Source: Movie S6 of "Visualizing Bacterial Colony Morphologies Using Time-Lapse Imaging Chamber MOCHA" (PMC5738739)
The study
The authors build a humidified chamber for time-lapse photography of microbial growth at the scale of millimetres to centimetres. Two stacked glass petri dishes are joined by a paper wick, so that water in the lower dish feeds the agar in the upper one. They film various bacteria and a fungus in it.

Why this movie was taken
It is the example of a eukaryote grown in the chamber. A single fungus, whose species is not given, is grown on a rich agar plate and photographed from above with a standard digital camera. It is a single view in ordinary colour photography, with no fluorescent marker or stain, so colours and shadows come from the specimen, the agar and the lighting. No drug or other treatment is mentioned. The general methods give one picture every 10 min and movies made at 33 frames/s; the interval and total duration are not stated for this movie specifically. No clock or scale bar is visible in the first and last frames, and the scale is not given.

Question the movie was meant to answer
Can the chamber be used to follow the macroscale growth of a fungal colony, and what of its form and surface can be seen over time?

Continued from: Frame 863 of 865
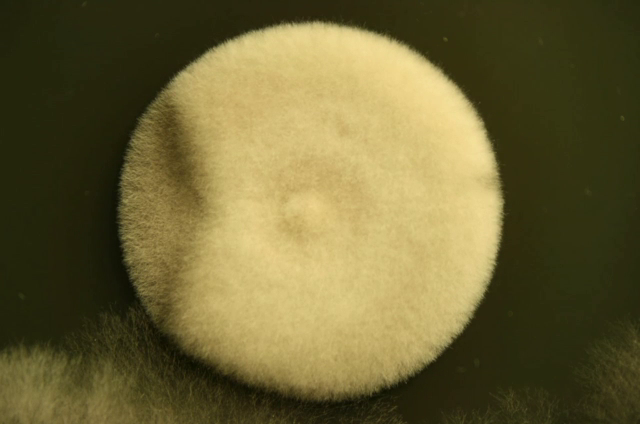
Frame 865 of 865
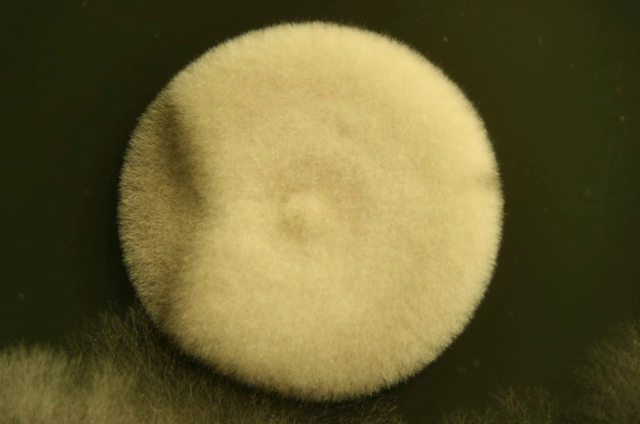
Neither mycelium changes visibly over these last two frames. At its recent, slower pace the main colony should widen by less than 0.2%, so its unchanged margin does not mean that the tips have stopped. The dull arc around the peak, the softened spot, the rim patch and the short crease all keep their form, as expected of old aerial hyphae over so short a time. The slight dimming is shared by the agar and so reflects lighting.

The recording therefore ends while the main mycelium is still expanding but slowing, before any plateau, and bare agar still narrowly separates the two invading fringes. Where their threads meet or lie against the main margin, no barrier, clearing or collapse is visible, so the outcome of the encounter stays open. Whether the arc marks ageing, pigment or early sporulation also remains unresolved, because spores cannot be distinguished at this magnification.

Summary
The fungus grows as a mycelium: in filamentous fungi, hyphae lengthen at their tips (PMC8262946), branch behind them and send up aerial hyphae. By frame 1 it was already a small, fluffy colony. By frame 865 it had widened seven- to eightfold and stayed nearly circular. Its dense edge sped up over roughly the first 40 frames, then gained width at a nearly constant rate to about frame 521, as expected if a peripheral zone feeds the margin. From there it slowed gradually without stopping: by about 8% over frames 521–645, 16% by 645–707, a quarter by 707–777 and a third by 777–863.

Older aerial hyphae kept their place while the edge moved on. A dull spot beside the peak was discernible by about frame 89, kept its depth for most of the run and faded from about frame 700. A rim patch on the same flank deepened as new mat was added outside it, its inner border creeping far more slowly than the margin. A dull, warm arc surrounded much of the peak by frame 863, while the one-sided shading there disappeared. A looser, faster mycelium entered around frame 680 and reached or overhung the main margin by frame 777. At 10 min per frame, unconfirmed here, the run would last about six days.

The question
The movie answers it clearly for colony spread and partly for form and surface. Frames 1, 217, 475 and 707 show a margin that can be followed continuously, with no visible collapse or cracking of the agar, and frame 865 shows the colony still whole. The chamber therefore supported long macroscale growth, although the slowing might reflect the chamber as well as the fungus. Aerial tufts, the central peak, the shaded rim, the late arc and the crease can all be seen over time. Height, submerged hyphae and spores cannot; one-sided light mixes relief with pigment, the early mat is overexposed, and the recorded brightness falls through the run. Without a scale or confirmed interval, growth gives only relative rates.

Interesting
First, the main mycelium begins to slow around frame 521, well before the newcomer is in view, and it slows on the far side too. Nutrient depletion, drying, cooling, its own waste or volatiles from a fungus out of view could cause this. I am fairly sure of the slowing, unsure of its cause. Calibrated radii from colonies grown alone and paired, with temperature and agar water logged, would test it.

Second, a second mycelium advances about three to five times faster and meets or overhangs the main margin without a visible barrier. After they meet, the facing margin gains about a quarter less than the opposite one, a possible local effect on top of the general slowing. The newcomer is probably another species; tolerance is unproven, because the movie ends soon after. Sequencing the ITS region of both, then filming the contact zone for longer under a microscope, would settle identity and outcome.

Third, the old mat changes late: shading around the peak evens out and an arc forms that is warmer than equally dull felt, as the spot already was, while the rim patch stays dark. The aerial mat may be levelling and ageing, or beginning to sporulate. I am moderately sure that the arc is more than shading, less so for the spot and the rim patch. Rotating the light, measuring height and sampling all three for spores would distinguish these.

